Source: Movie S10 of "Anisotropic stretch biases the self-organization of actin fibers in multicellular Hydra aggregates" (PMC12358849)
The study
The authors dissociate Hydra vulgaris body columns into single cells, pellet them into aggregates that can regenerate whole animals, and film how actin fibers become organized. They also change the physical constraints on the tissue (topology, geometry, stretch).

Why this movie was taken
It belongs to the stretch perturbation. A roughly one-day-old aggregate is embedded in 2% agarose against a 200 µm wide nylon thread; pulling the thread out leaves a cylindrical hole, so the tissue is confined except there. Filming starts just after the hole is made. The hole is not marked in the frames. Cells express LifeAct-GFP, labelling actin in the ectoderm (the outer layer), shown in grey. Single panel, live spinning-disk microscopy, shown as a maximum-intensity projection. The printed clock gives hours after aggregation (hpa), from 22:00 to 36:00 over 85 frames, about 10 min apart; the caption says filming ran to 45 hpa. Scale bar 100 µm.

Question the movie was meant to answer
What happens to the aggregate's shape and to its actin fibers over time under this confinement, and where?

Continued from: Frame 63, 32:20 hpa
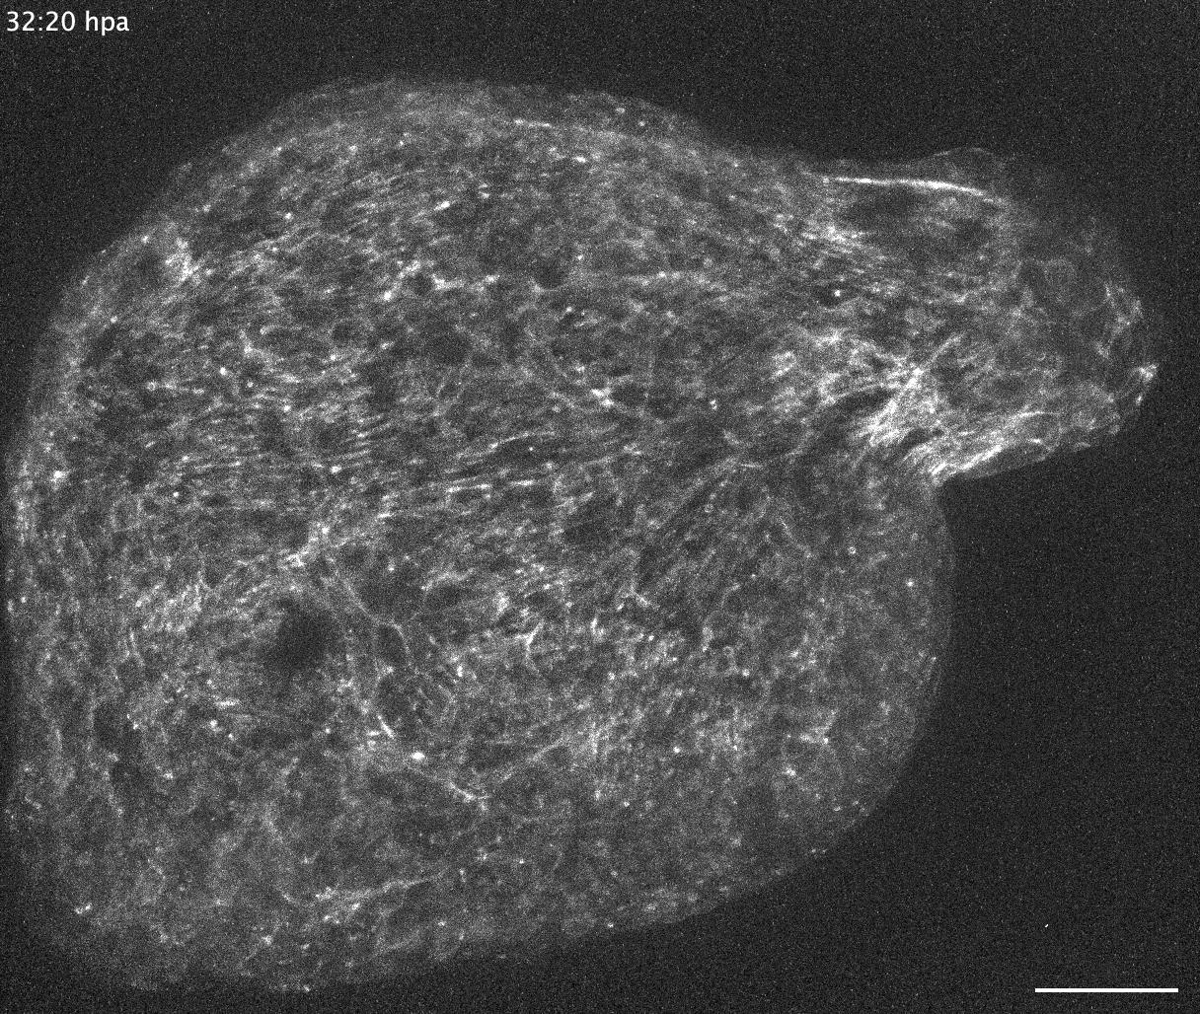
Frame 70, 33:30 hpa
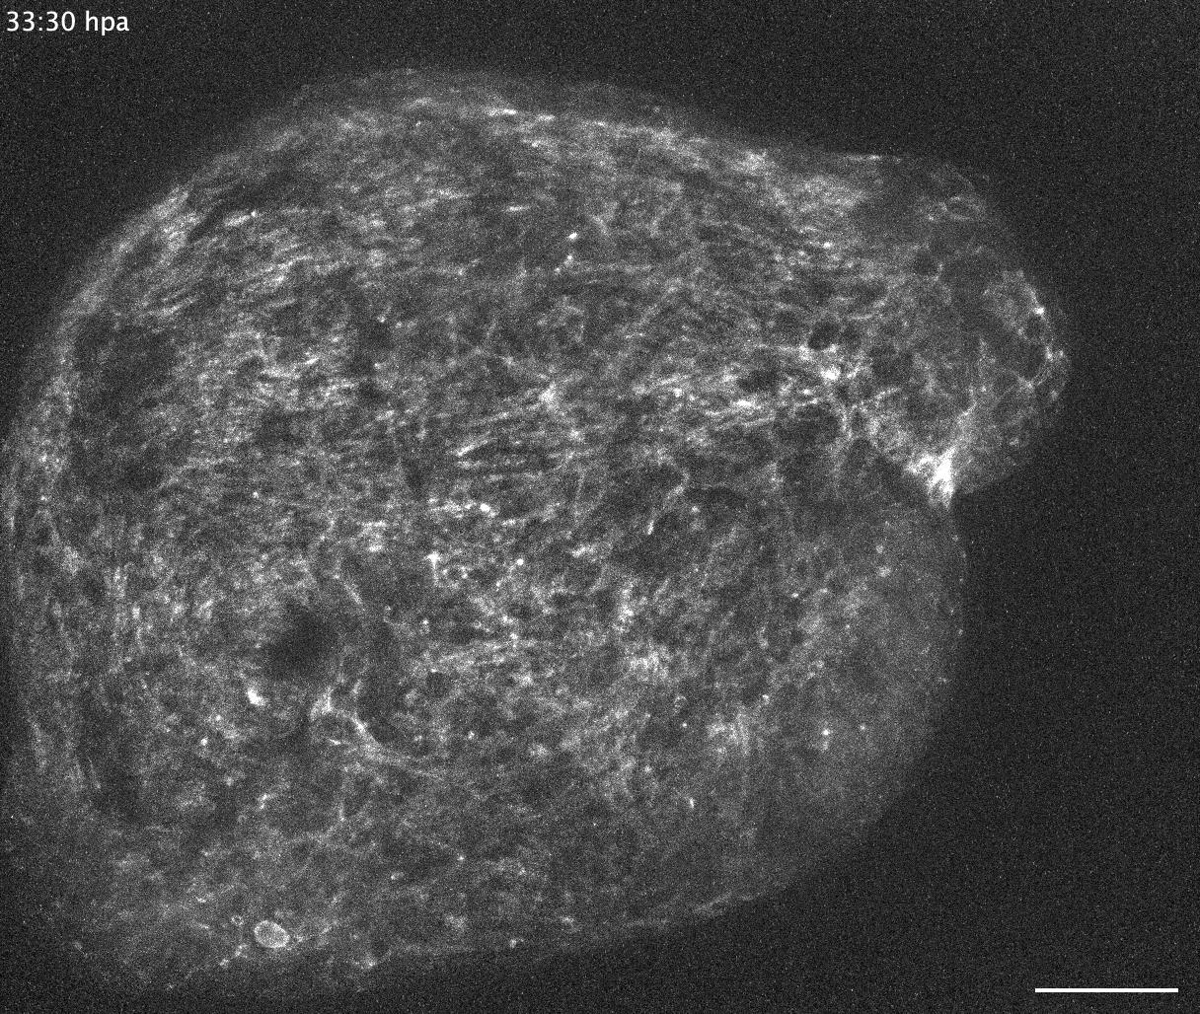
The aggregate holds its finger out for about an hour, its longest calm phase since the repeated retractions began, then contracts again. The tip varies by little more than 10 µm until 33:20, then retreats about 60 µm by 33:30. During the hold the body slowly regains about 2% of its area, as expected for gradual osmotic refilling after the loss at 31:50. At the retraction it does not shrink; some flanks sit slightly farther out, so fluid or tissue probably returns from the finger, favoring muscle contraction over a leak for this stroke.

During the hold, the ectoderm extends long, near-parallel fibers over most of the upper and middle body, clearest from 33:00 to 33:20, with shorter strands reaching lower. Sustained stretch may promote this order, or simply keep aligned fibers straight. At retraction they become short, irregular pieces, the opposite flank's cable disappears, and the lower bundle condenses into a corner focus, as in earlier contractions.

A dark patch about 40 µm wide in the lower body persists throughout, with strands of different orientations around it. It may mark a defect in fiber order or a tissue pit; its identity is unclear.

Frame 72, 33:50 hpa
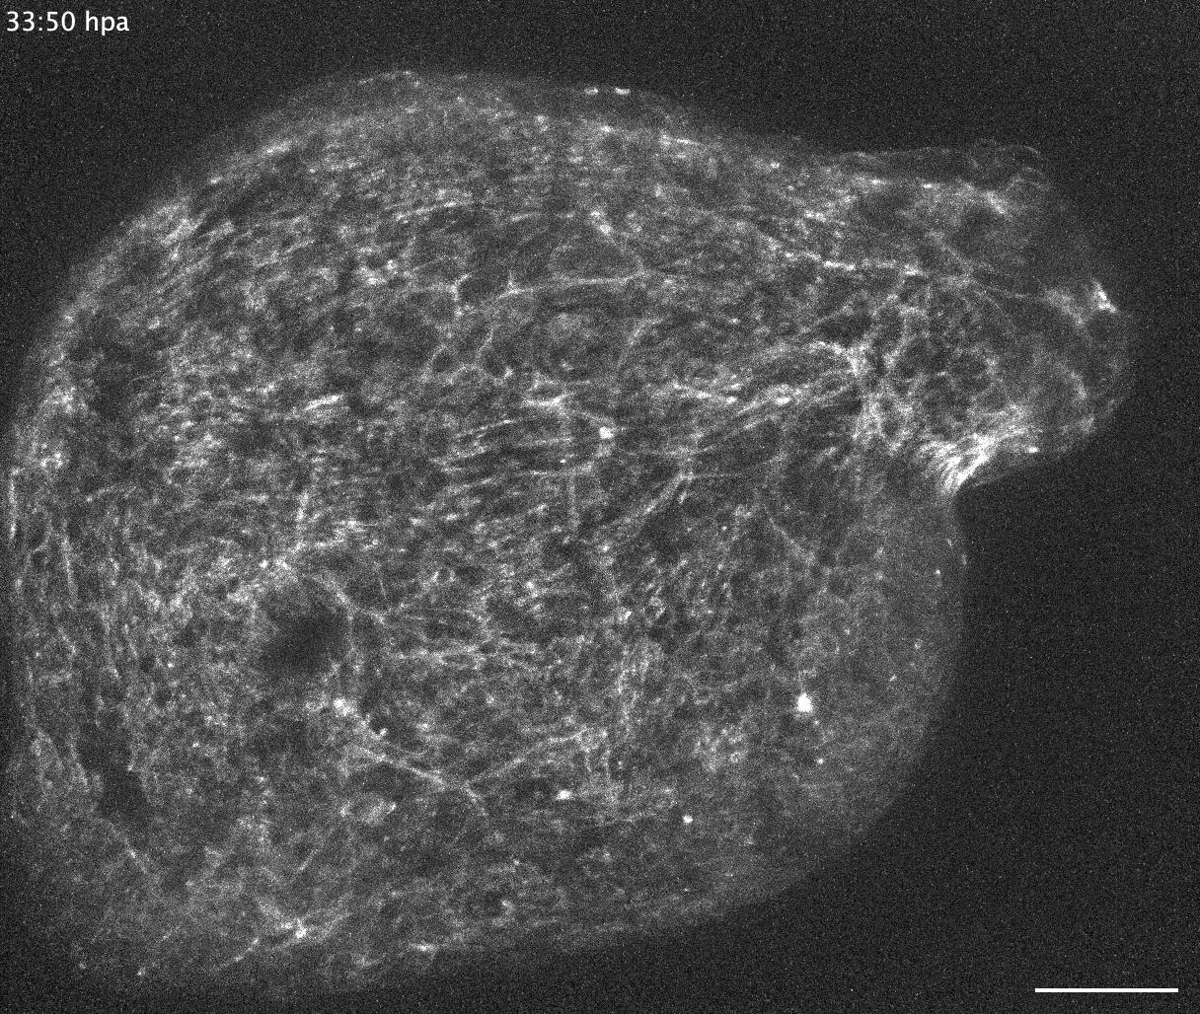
The aggregate relaxes from its latest contraction and pushes its finger back out, slowly at first and then faster: the tip gains about 10 µm by 33:40 and another 30–35 µm by 33:50, most of the 60 µm lost. The confined outline barely moves, so muscle relaxation again explains the recovery better than refilling after a leak.

Ectodermal fibers lengthen with the finger. The compact lower-corner focus splits into parallel strands and then opens into a fan running into the finger. The opposite flank's cable reappears, and long strands again span the middle body toward the neck.

Cable webs around dark, rounded areas sharpen in the upper body and finger while the finger extends, so they are not simply a sign of whole-tissue shortening; local contractions or a shift in imaged depth could contribute. Strands now arc around the lower body's persistent dark patch, with margin-parallel fibers on one side and opening-directed fibers on the other. This supports a defect in fiber order, though a pit remains possible.

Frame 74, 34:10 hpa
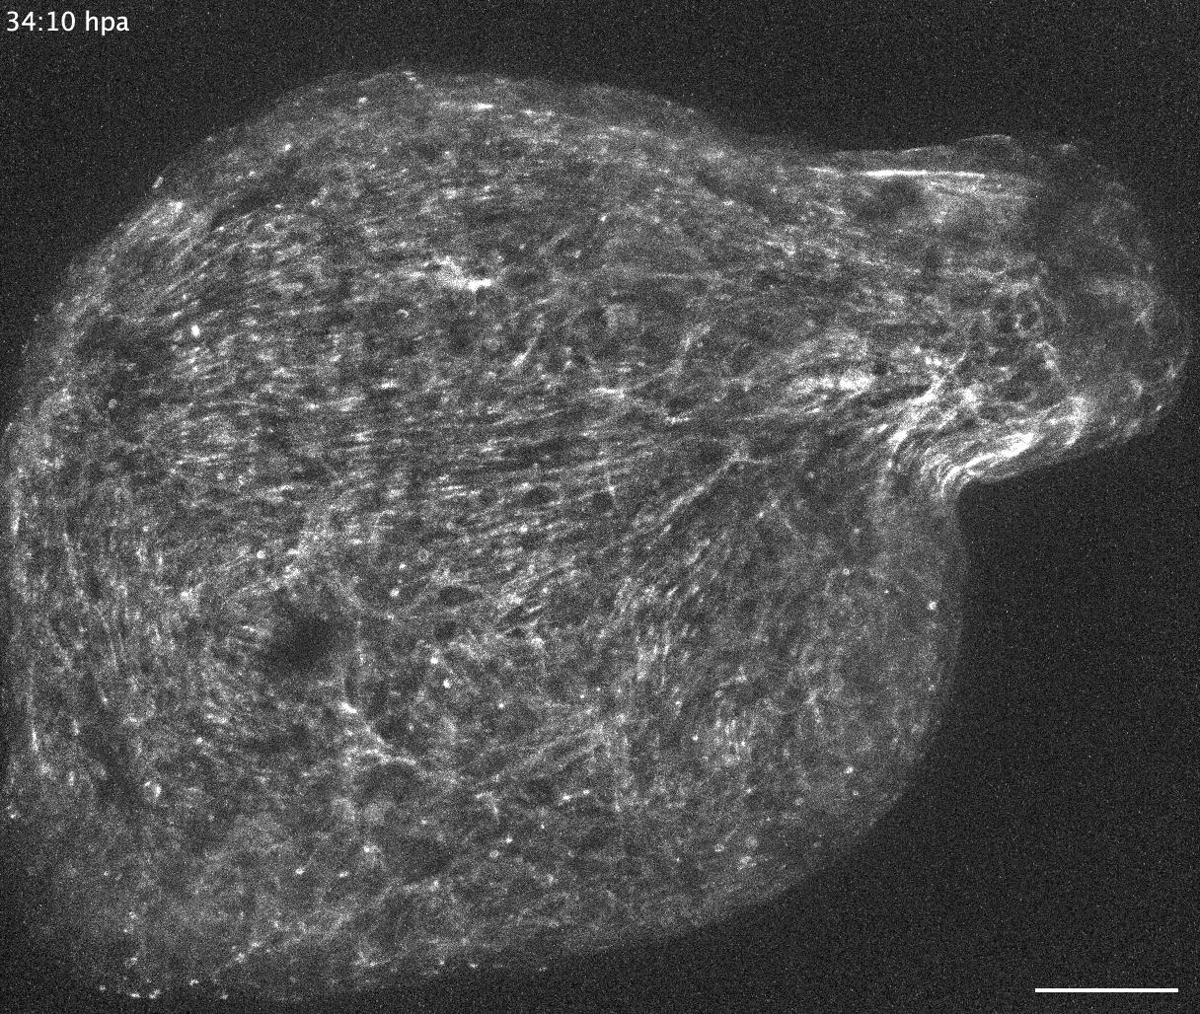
The aggregate keeps relaxing and extends its finger beyond the length it had just recovered. The tip gains about 15–20 µm by 34:00 and another 25 µm or so by 34:10, while the confined outline changes little apart from a slight deepening of the shoulder, where tissue may be drawn toward the opening.

The ectoderm now shows some of its broadest fiber order yet. Long, near-parallel strands fill the upper and middle body, and shorter ones in the lower body fan toward the neck. The opposite flank's cable straightens into a thin, bright line of roughly 120 µm by 34:10, and the lower bundle lengthens along the finger, both consistent with tension.

The upper-body webs largely fade by 34:00 as parallel strands replace them, leaving one compact focus, so those local contractions were probably late to relax, although imaged depth may contribute. Fibers curve more clearly around the persistent dark patch, from margin-parallel to opening-directed, strengthening the case for a defect in fiber order.

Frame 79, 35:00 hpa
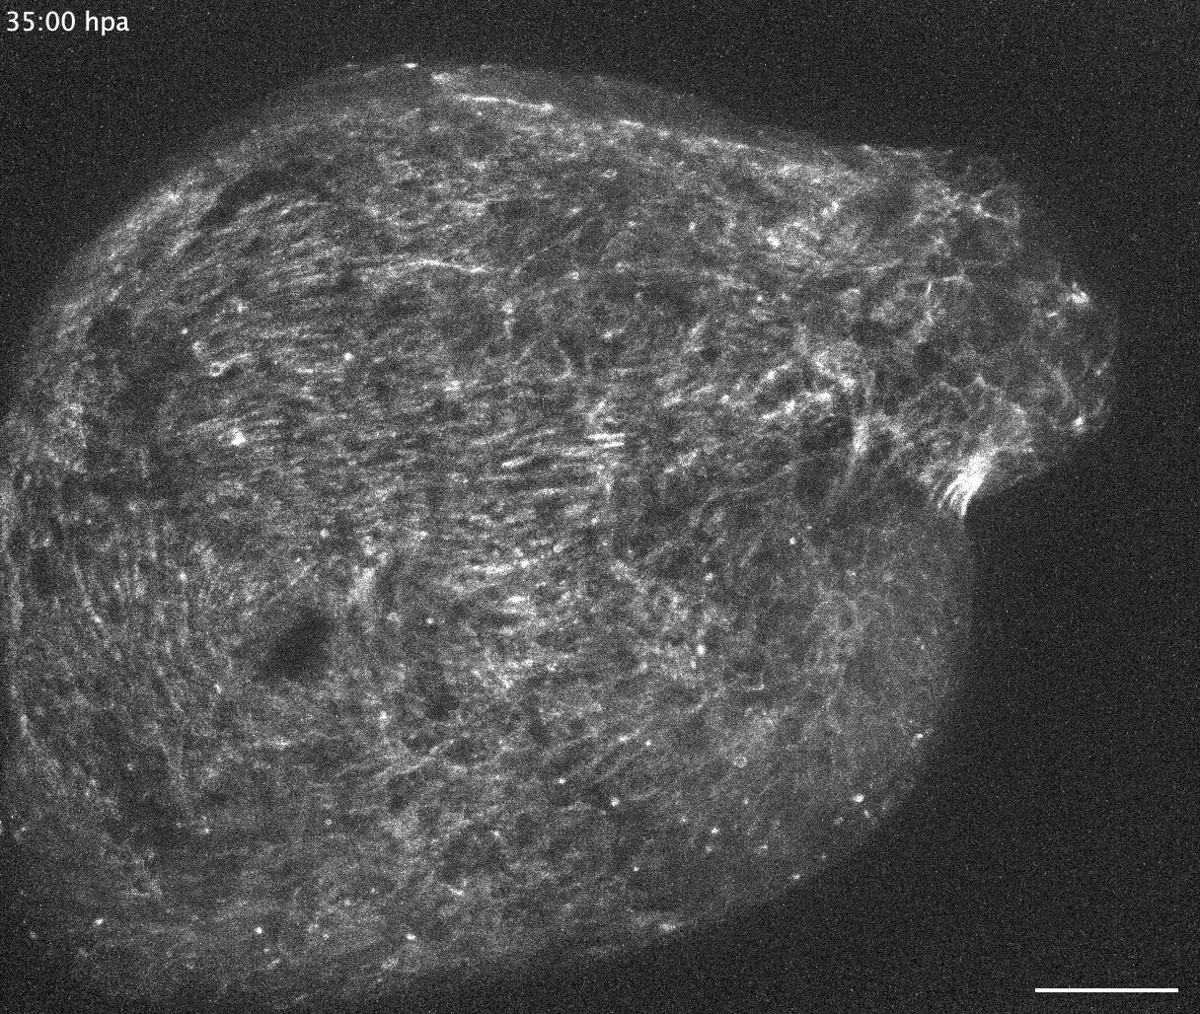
The aggregate holds its finger fully out for some 40 minutes, then contracts again: the tip stays at or near the edge of the imaged field until 34:50 and pulls back at least 55–60 µm by 35:00. The shoulder fills in by about 15 µm and several flanks move slightly outward, so the body probably takes back tissue or fluid from the finger. That favors muscle contraction over a leak, as at 33:30.

During the hold, the ectoderm spreads its order further into the lower body, where by 34:40–34:50 long strands bend sharply around the dark patch. The patch survives the contraction, as a lasting defect in fiber order or a pit would.

At retraction, the opposite flank's cable disappears, and the lower bundle condenses into a bright tuft of short, parallel strands at the neck corner. An actin web replaces the finger's long fibers. Mid-body strands shorten but still point toward the opening, so contraction again disturbs the alignment without erasing it.

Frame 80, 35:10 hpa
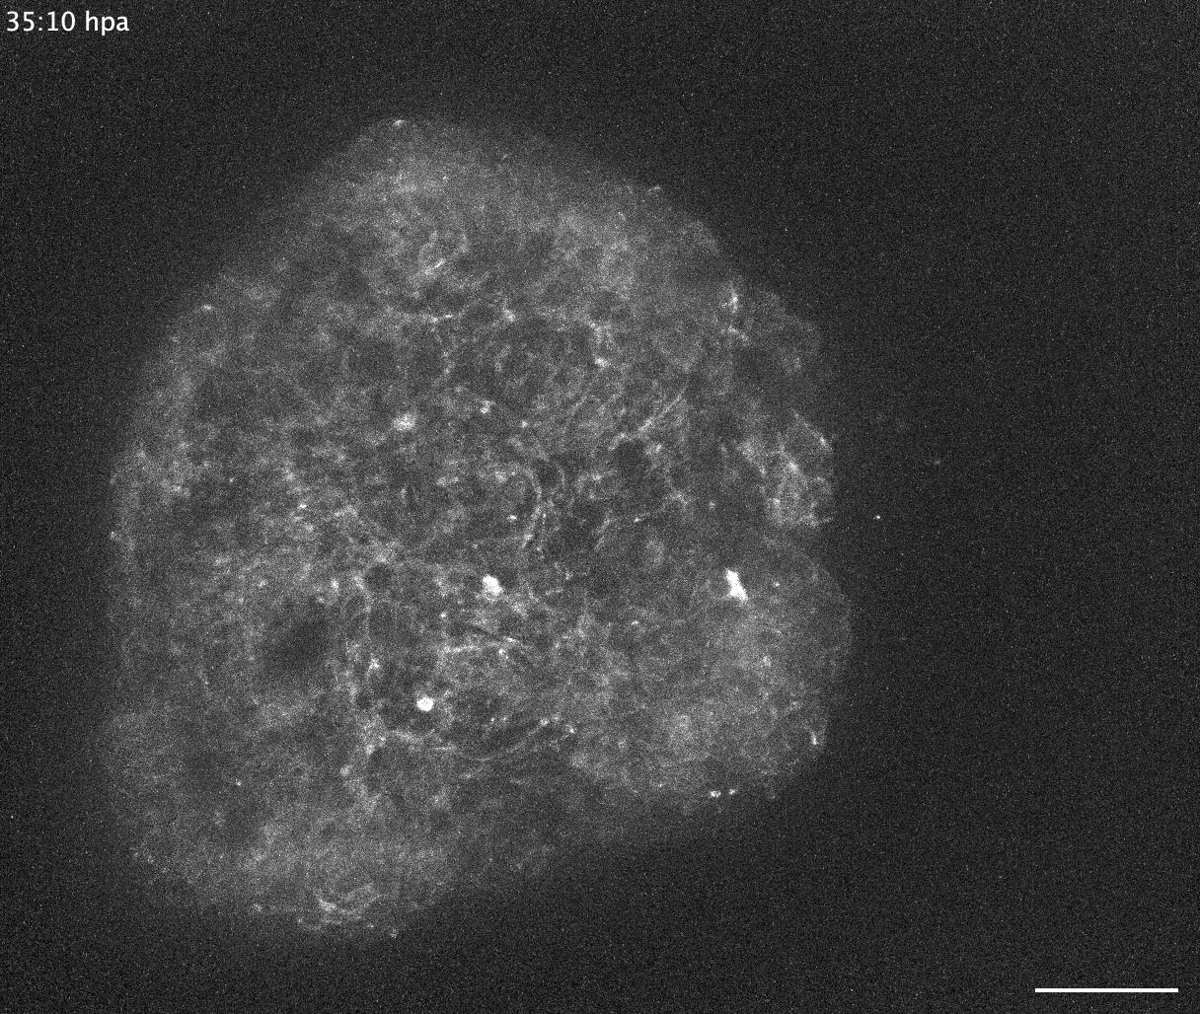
The aggregate collapses as a whole, far beyond the few-percent body shrinkage at 29:20 and 31:50. Within 10 minutes the finger withdraws by about 200 µm to a low stump, and the body draws in by roughly 40–85 µm on its flanks, creasing along its lower margin. Its projected area falls by about 35%, so the finger's contents have not simply moved back into the body. Rupture with loss of lumen fluid is now the likeliest explanation, probably driven by the contraction that began at 35:00: another aggregate of this study lost a comparable 26% of its area within one frame when punctured by laser in agarose. Bulging out of plane could contribute, but agarose should limit it. A few specks lie outside the stump, perhaps expelled material, though no tear is visible.

The ectoderm loses its visible parallel array: LifeAct now marks short, irregular strands, webs and several compact foci, with as little common direction as at 22:00. One focus, set well inward of the neck, may be the former corner tuft. Slackened, folded tissue and altered imaged depth could hide remaining order, so disassembly is not shown. The dark patch persists, fainter.

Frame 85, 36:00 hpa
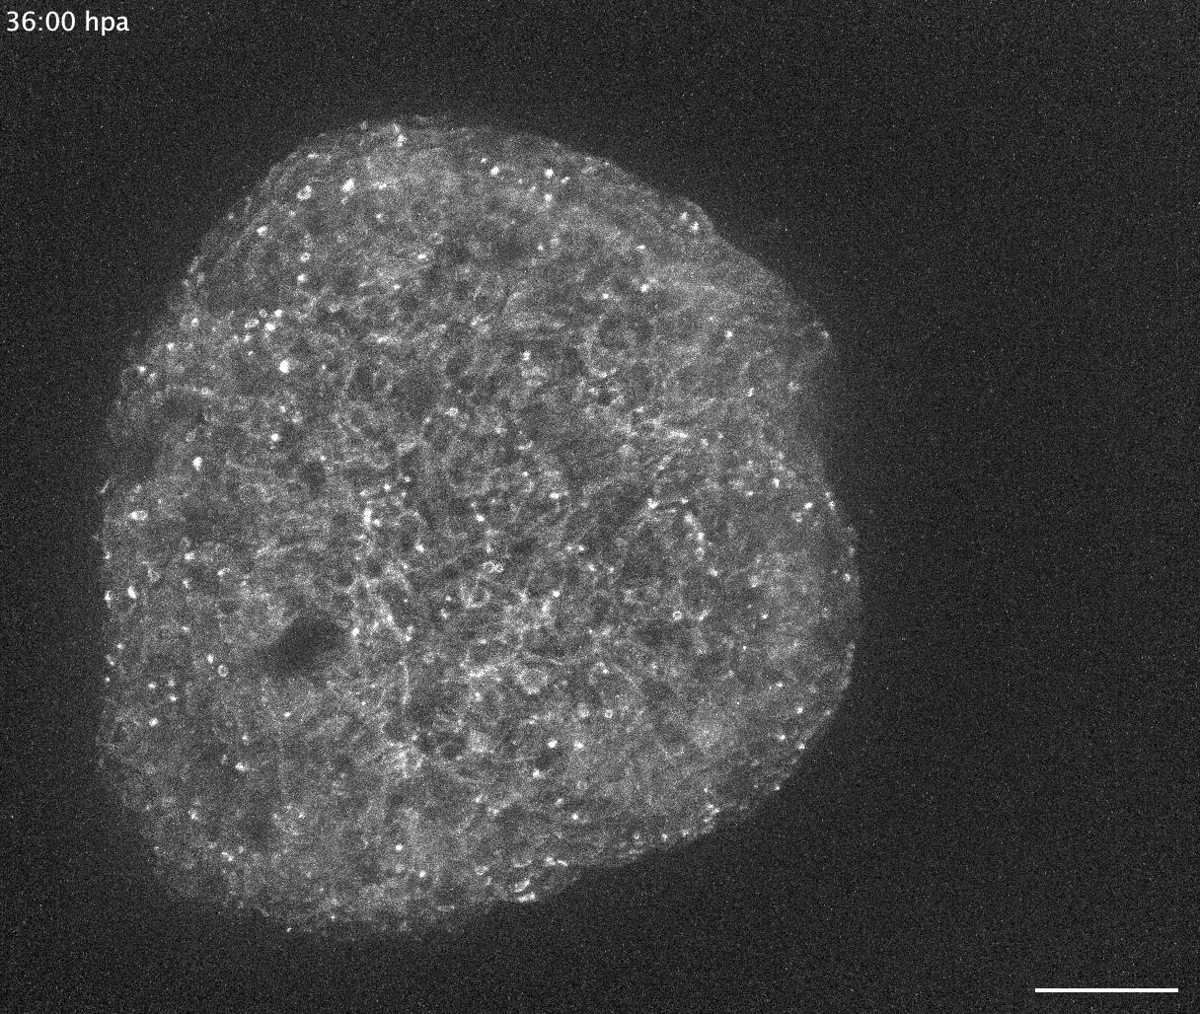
The aggregate stays collapsed, unlike after every earlier stroke. In 50 minutes it does not push its finger out again, although it previously recovered much or all of its finger within 20–30 minutes. It only rounds up: its area grows by 2–3%, the crease along the lower margin fills out by roughly 20 µm and the stump flattens into the body. This strengthens the case that the lumen ruptured and lost most of its fluid at 35:10. A laser-punctured aggregate of this study refilled as slowly, taking nearly eight hours to regain its size, and the body here also refilled only over hours after the smaller losses at 29:20 and 31:50. With little pressure left, relaxing muscle would have nothing to re-extend the finger. Prolonged contraction remains possible.

The ectoderm's intense foci disperse by 35:30, so they were transient. An actin web spans the center at 35:20, then breaks into short strands as tension probably eases. From 35:40, puncta and small rings spread over the whole surface, as around 25 hpa; if they are apical, slack, thicker tissue or a shifted imaged depth could reveal them and hide basal fibers. Fine strands on the shoulder suggest that some order survives. The dark patch persists, sharper again, so it is not a product of stretch alone.

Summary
Hydra ectodermal cells are both epithelium and muscle, so this aggregate's shape depends on contractile actin fibers, probable internal pressure and agarose confinement. At 22:00 its actin is short and disordered. A faint dome beside a notch, presumably at the hole, grows from 22:00 and stands about 85 µm beyond the notch by 23:10. Neck actin strengthens first; parallel fibers appear on the shoulder and adjoining upper flank by 25:20–25:40, fan into the body by 27:30 and enter the finger by 29:10.

The lobe makes small backward steps from 24:20 and large strokes from 29:20. Some strokes involve only the finger (30:30, 33:30, 35:00). At 29:20 and 31:50 the body also loses about 4–6% of its area and refills over hours, although the finger re-extends within 20–30 minutes; this fits contraction with partial fluid loss. Fibers shorten during retraction, then regain length and order. During long holds, at 32:20–33:20 and 34:10–34:50, aligned fibers cover most of the upper and middle body. At 35:10 finger and body collapse together and do not re-extend by 36:00, so rupture is likely but not directly seen, and visible long-range order is mostly lost.

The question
Partly answered. The aggregate elongates at one place, where the finger's roughly 200 µm base matches the thread. Elsewhere the outline is restrained but not fixed: the body creeps out, by about 50 µm along its lower margin, until 28:00. Ectodermal fibers become parallel first on the shoulder and upper flank near this neck and later across much of the body, mostly pointing toward the opening; compare 22:00 with 29:10, 33:20 and 34:10. The far flank instead aligns along its margin. This supports local extension guiding direction, but stretch is not measured and tissue flow could also orient fibers. An opening is not needed for alignment itself: in the study's Movie S5, a laser-punctured aggregate in agarose without a thread hole shows parallel fibers by about 30 hpa, in curved domains; it is only a rough control. The unmarked hole and the late collapse (35:10–36:00) leave final patterning unresolved; this clip also ends before 45 hpa.

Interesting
1. The strokes may be of two kinds: contractions that keep the fluid in, and contractions that also open a brief leak. I am fairly confident that body area recovers after the first kind and stays low for over an hour after the second, less of the leak itself. In regenerating Hydra fragments, fiber contraction opens holes that typically reseal in about 10 min [PMC11925399], so 10-minute frames would miss them. Faster calcium and lumen-dye imaging, plus a contraction blocker, would test it.

2. The whole-body collapse at 35:10 is probably a large lumen rupture, perhaps at the unsupported finger. Confidence is moderate: area falls by about 35% and regains only 2–3% in 50 minutes, much like the laser-punctured aggregate of Movie S5, but no tear is visible. Volumetric imaging would separate leakage from out-of-plane bulging.

3. Fibers bend around a dark patch in the lower body, possibly a defect in fiber order or a tissue pit. Confidence is low. It is already present at 22:00, drifts only about 20 µm by 28:00, and then stays within about 5 µm even as the body shrinks, so a shadow or attachment outside the tissue is a serious alternative. Depth-resolved imaging, tracking labelled cells and moving the sample would distinguish these; later filming would show whether a mouth or foot forms there.

